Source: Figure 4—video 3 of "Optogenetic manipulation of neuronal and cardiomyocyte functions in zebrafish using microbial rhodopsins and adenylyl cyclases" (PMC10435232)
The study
The authors express light-sensitive microbial proteins in zebrafish larvae, in hindbrain neurons or in heart muscle cells, and test what light does to the cells that carry them.

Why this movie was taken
It is one of a set comparing channels in the heart. The 4-day-old larva, from a line lacking melanophores, expresses CrChR2[T159C]-mCherry, a light-gated cation channel, in cardiomyocytes (Gal4-UAS, myl7 driver). It was embedded in agarose and left to recover from anaesthesia. An area covering the whole heart was lit with 470 nm light for 100 ms (0.5 mW/mm2); a blue circle marks when. The single greyscale panel comes from an infrared camera (recorded at 67 frames per second); it shows brightness and movement, not mCherry fluorescence. The printed clock runs from -2 s to 5 s, about 33 ms per movie frame; zero is presumably light onset, though this is not stated. No scale bar; the view is not stated.

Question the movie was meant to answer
Does the movement of the heart differ before, during and after the light pulse, and if so how and when?

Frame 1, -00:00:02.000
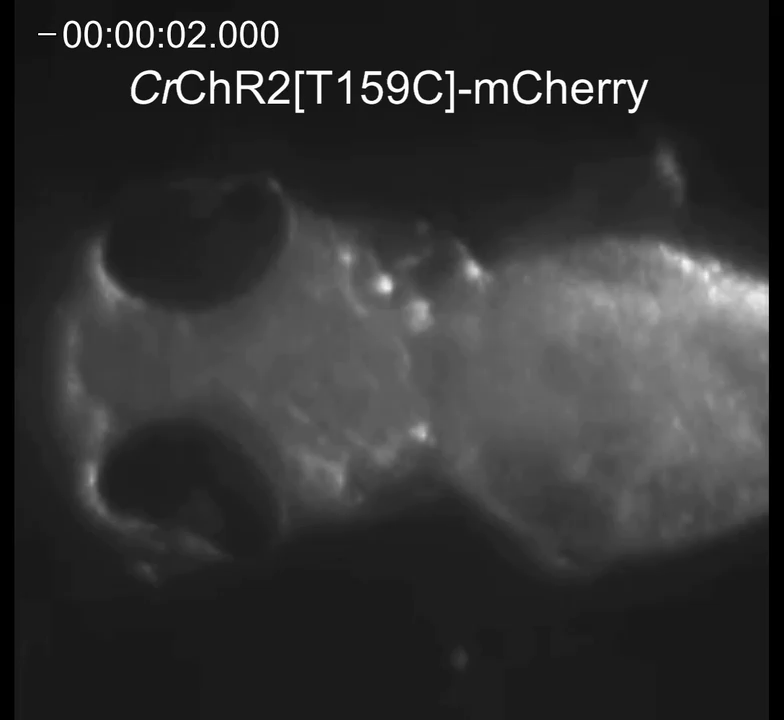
The system is the heart of a 4-day-old zebrafish larva, a two-chambered pump lying between the head and the yolk. At this age pacemaker cells at the inflow end normally depolarize on their own, two to three times a second. The impulse spreads through gap junctions across the atrium, pauses at the atrioventricular canal, then crosses the ventricle; in each cardiomyocyte, calcium entry drives contraction.

Here the cardiomyocytes also carry CrChR2[T159C], which blue light opens to let cations in and depolarize the membrane. A brief pulse could trigger an extra beat, or, if depolarization outlasts it, keep sodium and calcium channels inactivated so that the next beats fail. The test is which occurs, and how soon rhythm returns. Infrared imaging should barely activate the channel.

The larva is now in its pre-stimulus state, two seconds before the clock's zero and with no light marker showing. The two eyes flank the head, and the broad, bright mass behind is probably yolk, suggesting a ventral view with the heart in the region between. The chamber walls are not clearly resolved, and one still frame cannot show beating, so rhythm must be read from the tissue movement that follows.

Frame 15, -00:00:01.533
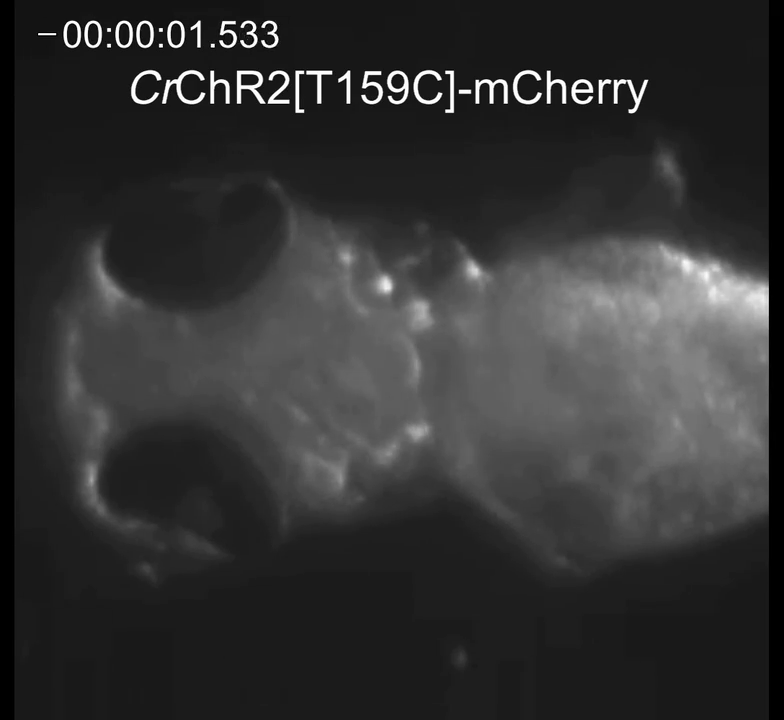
The heart is beating on its own before any blue light. A curved wall at the rear of the heart region, just in front of the yolk, goes through a repeating cycle: faint at the start, it becomes a sharp, rearward-bulging edge by about -1.83 s, fades near -1.70 s, and is sharp again at -1.53 s. The two returns are about 0.3 s apart, so the rate is roughly three beats per second, rough because so few cycles are covered, and in line with the expected pacemaker rhythm.

The bulge probably marks a chamber filling or blood shifting against the pericardial wall, but which chamber, and whether it is filling or emptying, cannot be settled here. Tissue along one side of the heart region also sharpens late, while eyes and jaw stay still, so whole-body movement is unlikely. The channel-expressing cardiomyocytes thus keep a working spontaneous rhythm under infrared, the baseline for judging the pulse.

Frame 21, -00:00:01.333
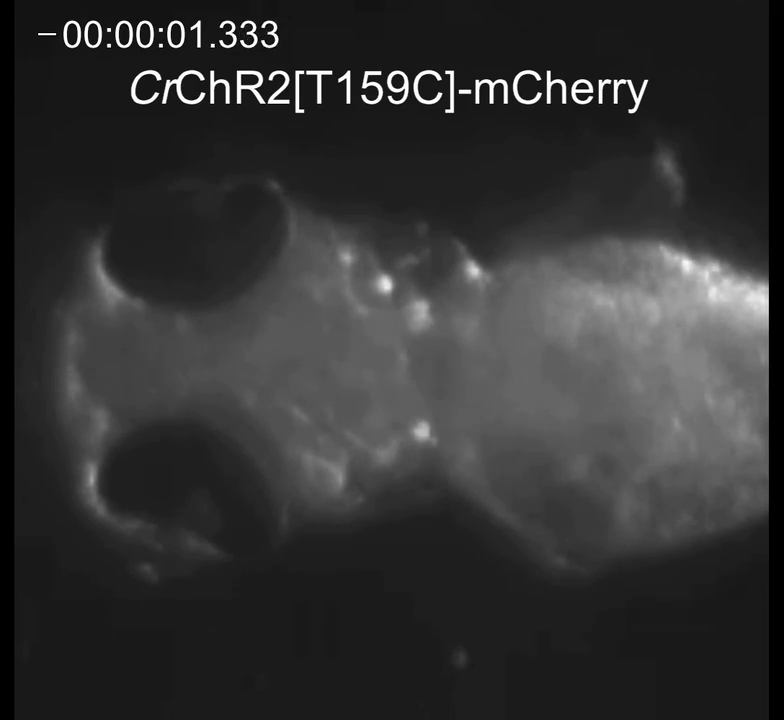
The heart is completing another spontaneous beat, and this interval catches the rear wall withdrawing. The wall holds its rearward bulge until about -1.47 s, then draws toward the head and loses its sharp edge over the next 0.13 s or so, until it is barely visible. This headward retreat shows that the wall really moves, although some of the fading may be the tissue leaving focus.

The simplest reading is that cardiomyocytes in the underlying chamber are shortening and expelling blood. Passive displacement by the other chamber remains possible, because the view does not identify atrium or ventricle. Tissue at the side of the heart region changes in the same period, from a spread streak to a compact bright spot, so the motion reaches beyond one edge.

The wall passed the same midpoint of its last withdrawal about 0.32 s earlier, near -1.71 s, so the rate is slightly over three beats per second, close to the earlier estimate. No light marker has appeared, so this is still pacemaker-driven baseline activity.

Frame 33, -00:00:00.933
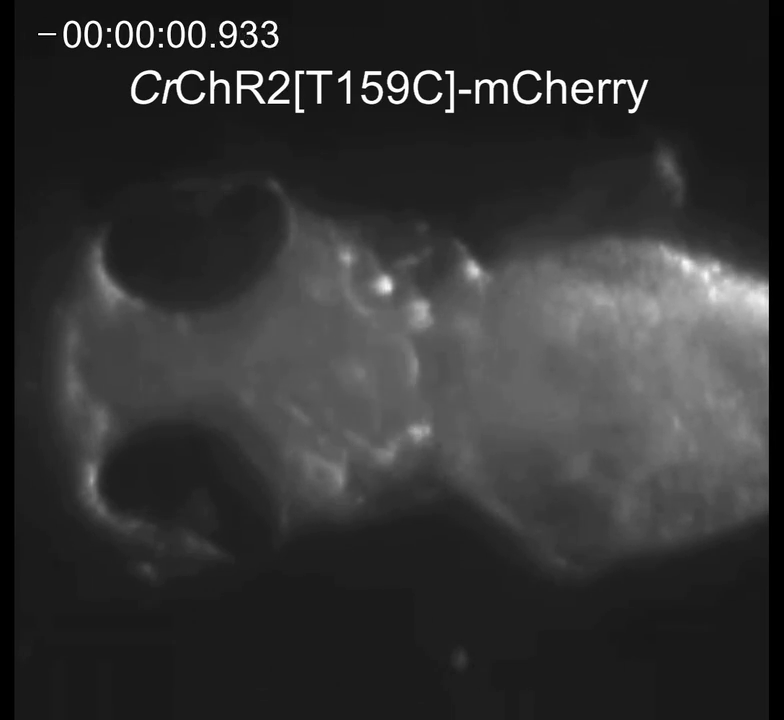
The heart keeps its spontaneous rhythm, running through one full beat and starting the next. The rear wall moves back out toward the yolk, is sharp and fully bulged by about -1.20 s, retreats headward until it is faint near -1.00 s, and is bulged again by -0.93 s. Its edge shifts position along with its sharpness, which strengthens the case for real wall movement.

Averaged over the three cycles since -1.83 s, the period is roughly 0.3 s, or about three beats per second. The apparent difference between individual cycles is within the sampling error, so it is not evidence of an irregular rhythm.

The bright tissue at the side of the heart region follows the same beat, spreading when the wall bulges and becoming compact when it withdraws. This locked phase probably reflects one pump cycle moving both, either through two alternating chambers or through one chamber tugging its surroundings. Blue light has still not been marked, so baseline conduction and contraction look steady.

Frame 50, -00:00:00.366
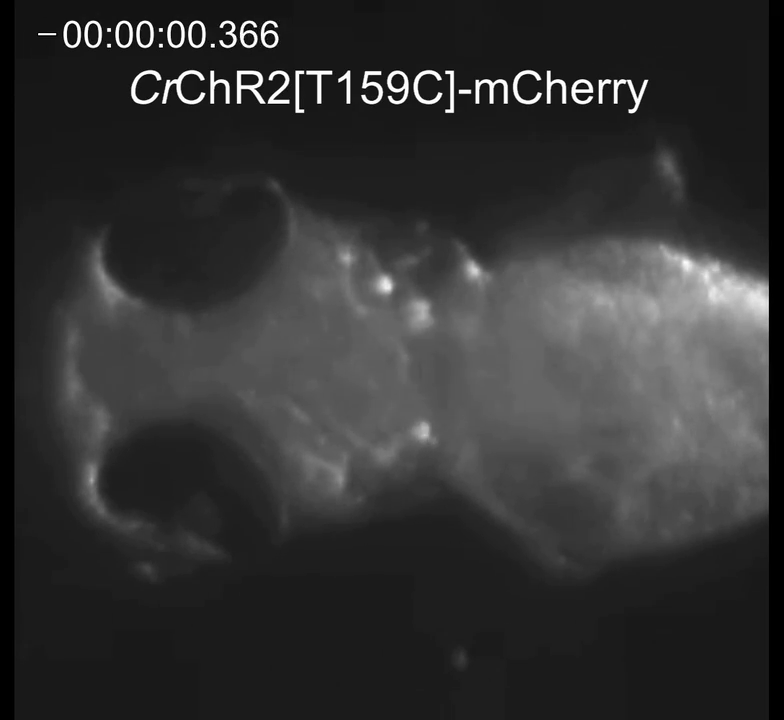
The heart completes nearly two more spontaneous beats with no light marker, so the pacemaker rhythm is steady shortly before the pulse. The rear wall stays bulged from -0.93 to -0.83 s, fades and draws headward by about -0.70 s, is bulged again at -0.57 and -0.47 s, and has withdrawn once more by -0.37 s. Withdrawals therefore recur about every 0.3 s, still close to three beats per second, with similar excursion each time.

The side tissue is spread early in each bulge and already more compact late in it, while the wall is still sharp. This refines the earlier note: the two are coupled but perhaps slightly offset, as sequential atrial and ventricular contraction could produce, though the chambers remain unidentified.

If this rhythm holds, the wall should be near another withdrawal around clock zero. That matters because recently excited cardiomyocytes are refractory, so the light's effect may depend on when in the cycle it arrives.

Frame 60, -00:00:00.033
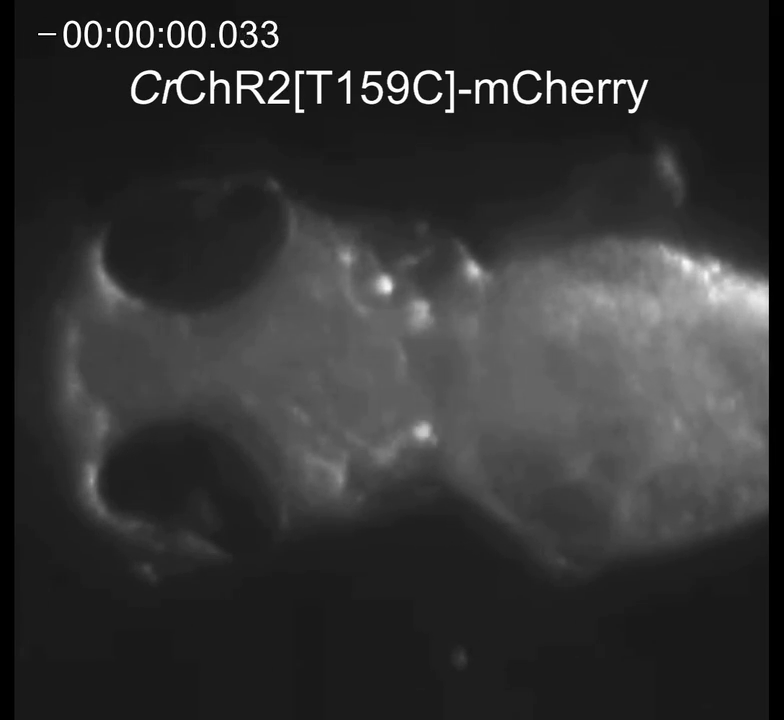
The heart completes one last spontaneous beat before clock zero, still with no light marker, so the baseline is rhythmic right up to the expected pulse. The rear wall goes from withdrawn at -0.37 s to fully bulged by -0.27 s, then eases headward and fades until it is withdrawn again at -0.03 s. That cycle of about 0.33 s matches the established three beats per second.

The stroke is uneven: the wall moves out within about 0.1 s but takes roughly 0.2 s to return. The quick outward phase could be rapid filling driven by the other chamber's contraction, with the slower return being this chamber's own emptying, but wall motion alone cannot separate contraction from passive displacement. The side tissue is again spread during the early bulge and compact by -0.20 s, supporting the offset noted before.

As predicted, light would arrive near full withdrawal. An undisturbed pacemaker should push the wall out again within about 0.1 s, so a missing or mistimed bulge would suggest that light altered the rhythm.

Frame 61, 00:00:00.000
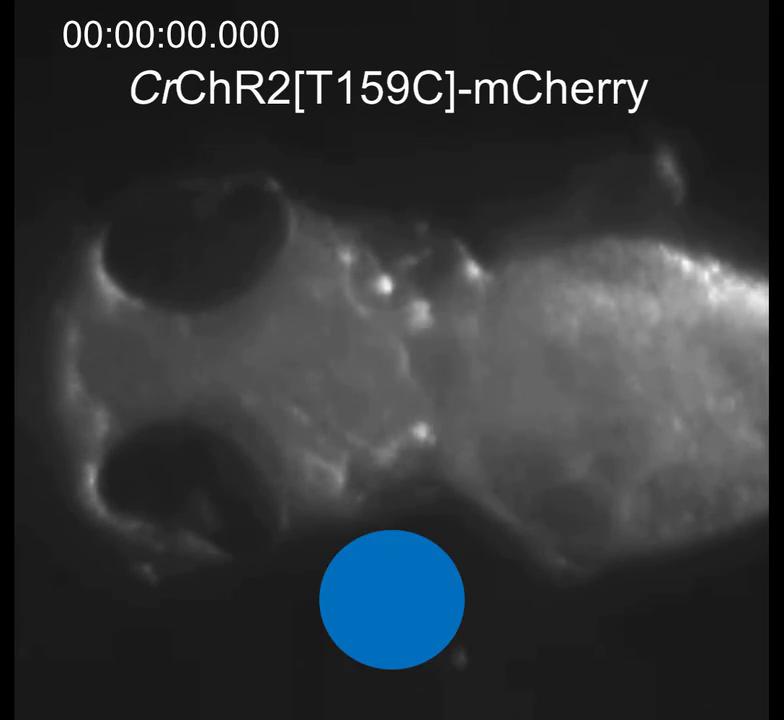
The cardiomyocytes now receive blue light: the marker appears at clock zero, confirming that zero is light onset. CrChR2[T159C] is known to open within milliseconds, so an inward cation current should already be depolarizing the lit cardiomyocytes, probably throughout the heart at once rather than in the usual order from inflow to ventricle. Neither the current nor the voltage is visible here.

The heart has just begun its next outward stroke. The rear wall is still close to full withdrawal, but its edge has shifted slightly toward the yolk and is a little clearer than 33 ms earlier, as at the start of earlier bulges. This small advance is almost certainly the pacemaker's own beat: it falls on schedule, and contraction lags depolarization by calcium release and filament sliding, so light arriving now could hardly have moved the wall yet. The pulse therefore meets a heart that is about to fill the chamber behind this wall, and the question is whether that beat runs its normal course.

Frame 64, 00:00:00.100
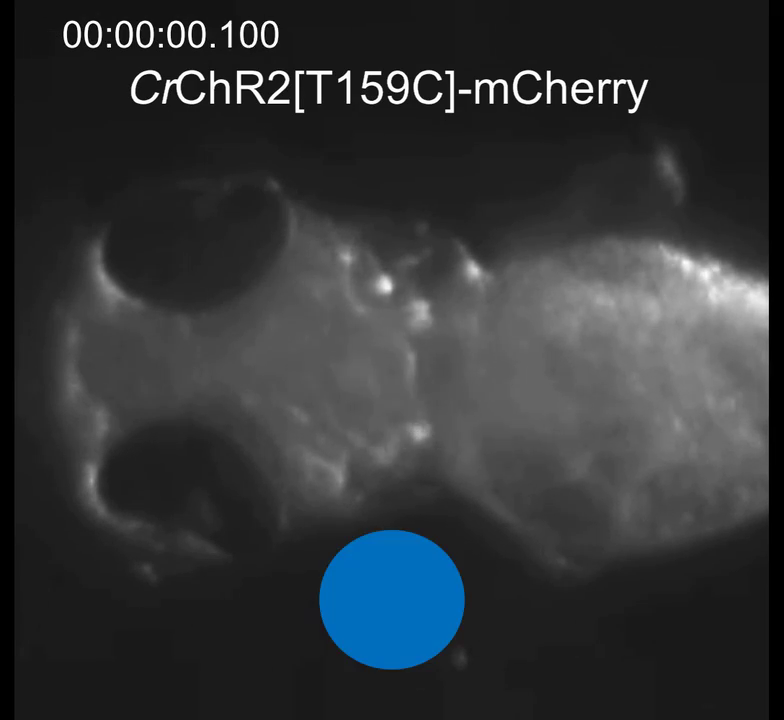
The heart makes its expected outward stroke but cuts it short, which is the first sign of a light effect. The rear wall bulges toward the yolk by 33 ms, about 0.32 s after the previous bulge, so the stroke is on schedule and was already starting at light onset. It reaches slightly less far than usual and holds only to 0.07 s; by 0.10 s it has retreated about a fifth of the way toward the head. In every earlier beat the wall was still fully out this long after its outward stroke. The side tissue briefly spreads as the wall moves out and is more compact again by 0.07 s.

The outward stroke probably belongs to the pacemaker's beat, pushed by filling from the other chamber. The early retreat probably means that CrChR2[T159C] has depolarized the cardiomyocytes under this wall directly, so that they contract before the natural impulse has finished its delay and before the chamber is full. In zebrafish hearts, brief light-driven depolarization through another channel is known to trigger ventricular contractions (PMC6304430). The marker is still on, near the end of the 100 ms pulse.

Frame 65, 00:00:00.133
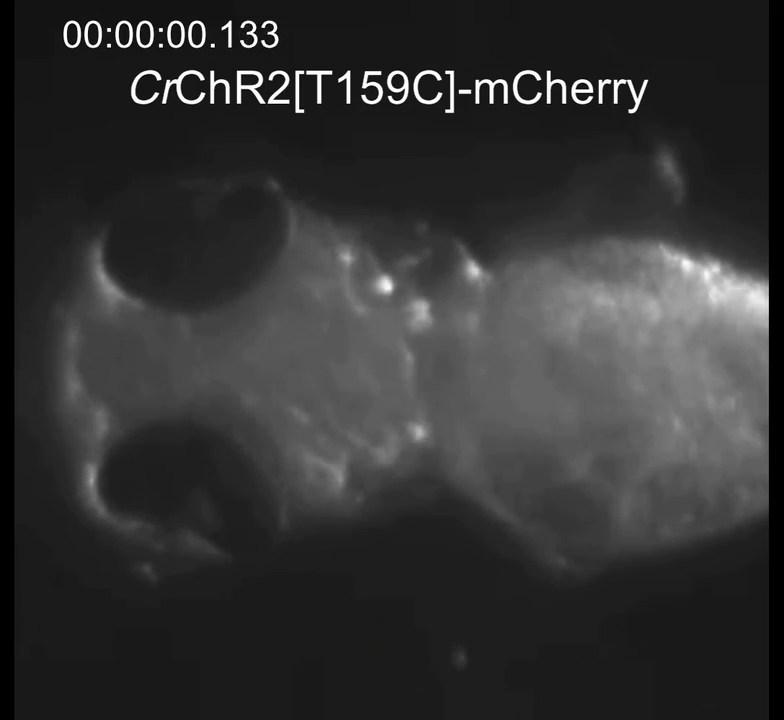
The heart is already well into an early return stroke as the pulse ends: the marker is gone at 0.133 s, and the rear wall has retreated more than a third of the way toward the head, with a softer edge. At this point after each baseline outward stroke the wall was still fully out, so the withdrawal is running nearly 0.1 s ahead of its usual schedule. Its speed is close to a normal return, so this looks like an ordinary contraction that started too soon, not a passive sag.

Cardiomyocytes under the wall were therefore probably fired by the light instead of waiting for the impulse to arrive from the other chamber. CrChR2[T159C] is no longer being driven open, but in other cells its current decays over roughly 50 ms (PMC4047080), so some inward current should remain. The cells may stay depolarized longer still once their own calcium channels have opened, but no voltage is visible here. A light-triggered excitation would leave them refractory for a time, and may also disturb the pacemaker, so the next stroke, normally due near 0.34 s, is the test.

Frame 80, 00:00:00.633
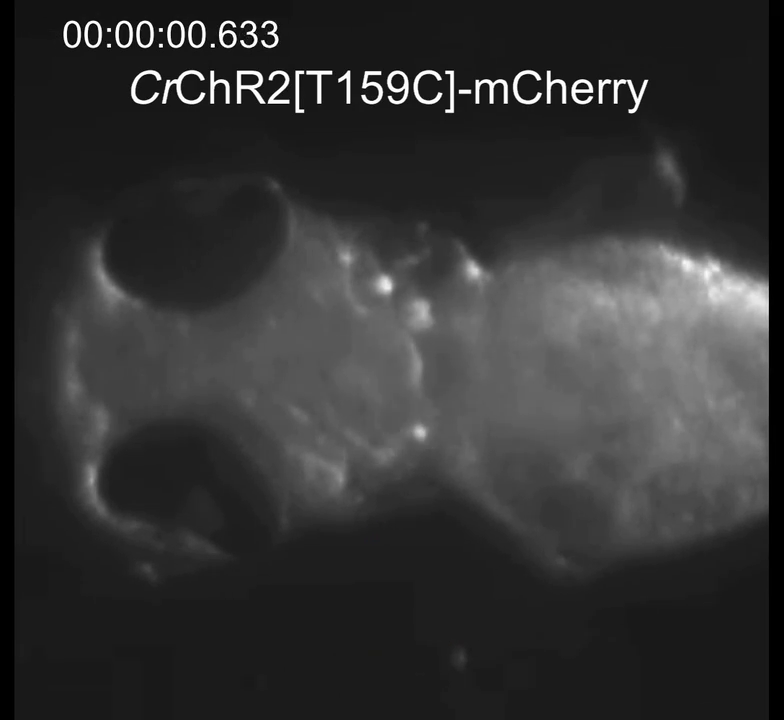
After its early contraction the heart misses its next full stroke, and this is its clearest departure from baseline rhythm. The rear wall reaches full withdrawal by about 0.23 s, as far headward as in any normal beat, then makes no bulge near 0.34 s. It instead creeps slowly back toward the yolk until 0.57 s, covering about a third of a normal stroke, and then snaps fully out between 0.60 and 0.63 s. The gap between outward strokes is about 0.57 s instead of 0.32 s.

The slow creep argues against a chamber clamped in contraction; it looks like a relaxed chamber filling passively, until the other chamber's next beat completes the filling. The tissue beside the wall suggests why a stroke was lost. At baseline it brightens while the wall withdraws and darkens abruptly as the wall bulges. Here it brightens early, darkens again by 0.20–0.27 s with no bulge, then slowly brightens until 0.57 s. The neighbouring, probably inflow, chamber may thus have beaten about 0.1 s early, while the other chamber was still contracted and could not fill.

The full stroke also returns about 0.07 s sooner than an undisturbed rhythm with one stroke left out. A light-evoked early beat that reset the pacemaker would explain both timings; lingering depolarization or refractoriness may also have contributed.

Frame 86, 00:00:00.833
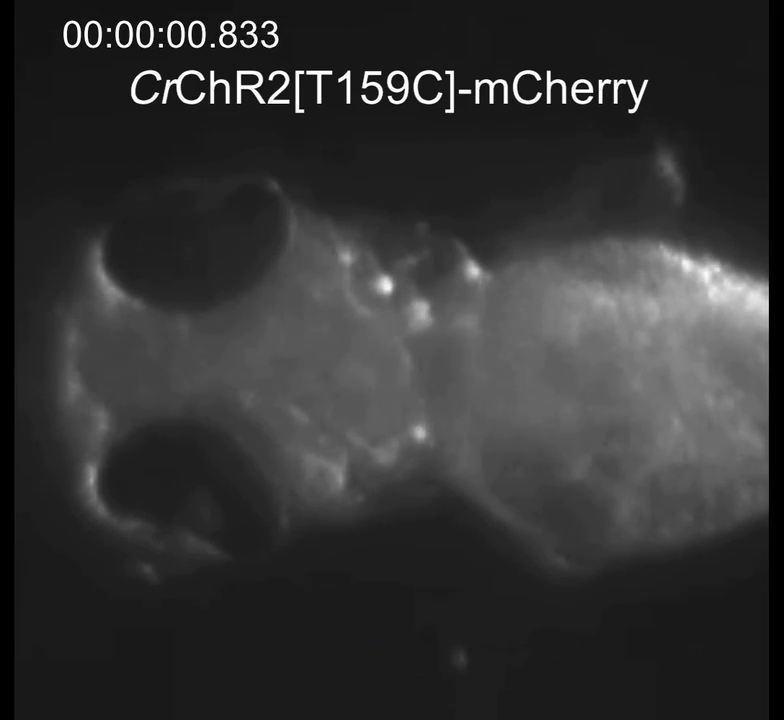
The heart follows its delayed outward stroke with a complete return, and this first full beat after the pause is larger than baseline. The rear wall reaches its most rearward position by 0.67 s, roughly 15% beyond the excursion of the pre-light bulges, stays out until about 0.73 s, eases headward through 0.80 s and is nearly withdrawn by 0.83 s. The wall stays out slightly longer than in any earlier beat, while the return has its usual speed, and the side tissue stays mostly compact.

The long pause probably let the chamber fill passively before the normal filling stroke was added, so its wall was pushed farther than usual. The full return shows that the cardiomyocytes then contracted well, which requires that they had repolarized enough for calcium entry and release. By now CrChR2[T159C] should be closed. Larger beats after a pause are also expected in other hearts, because stretched muscle contracts more strongly, but force is not measured here.

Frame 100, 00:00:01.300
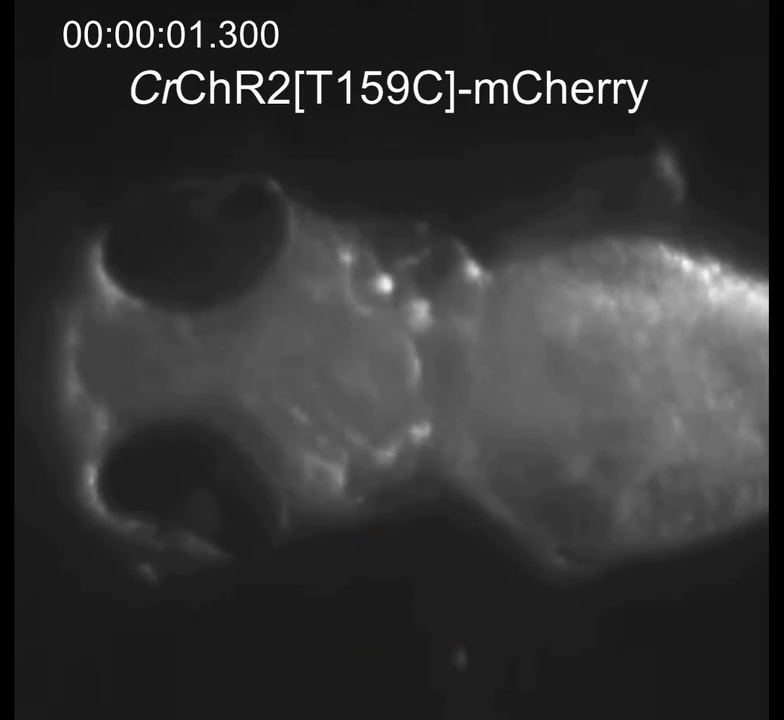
The heart is back to repeated beats at close to its baseline rate, so the light's effect on wall motion was brief, not lasting arrest. The rear wall is still withdrawn at 0.90 s, is sharply bulged at 1.00 and 1.07 s, retreats headward to withdrawal by 1.23 s and is bulged again at 1.30 s. The first interval after the pause is slightly long, about 0.36 s, and the next is 0.33 s, with the same fast-out, slow-back shape. The side tissue again brightens toward each withdrawal and changes as the wall bulges, so the coupling between the two is restored.

Recovered cardiomyocytes are therefore probably conducting and contracting on each pacemaker impulse, with no rebound acceleration. The outward strokes near 0.95 and 1.28 s come about 0.02–0.04 s earlier than an uninterrupted baseline rhythm would place them, roughly a tenth of a cycle. That small advance fits a pacemaker reset by an early, light-evoked beat better than one that kept perfect time while a single beat failed downstream, although a shift this small also allows a brief change of rate.

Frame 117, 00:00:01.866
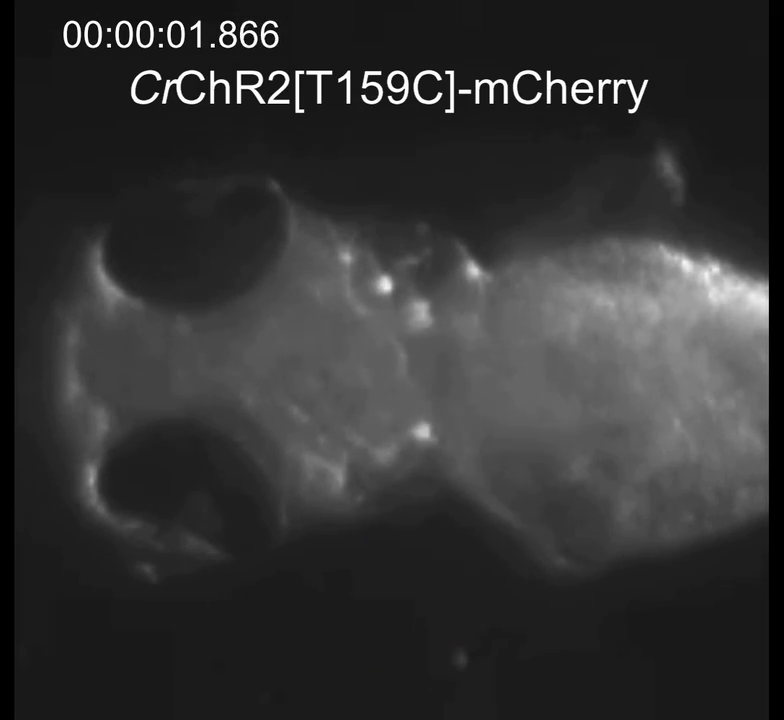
The heart keeps beating at its baseline pace, with almost two more full cycles, so the recovery after the missed stroke is holding and not just a brief run of beats. The rear wall is bulged at 1.30 and 1.40 s, has withdrawn by 1.50 s, is out again from 1.60 to 1.67 s, softens as it eases headward at 1.77 s and is faint and withdrawn by 1.87 s. Outward strokes since 1.28 s thus recur about every 0.32 s, and no further stroke is missed. The bright spot in the side tissue still peaks at withdrawal, just before each bulge, so the two parts of the pump remain coupled.

The cardiomyocytes have probably regained normal excitability, with no sign of lasting calcium overload or conduction block. The new bulge near 1.60 s again arrives about 0.03 s earlier than the pre-light rhythm predicts, so the small phase advance persists. A lasting shift of this kind is what a reset pacemaker would leave behind, though it is only about a tenth of a cycle.

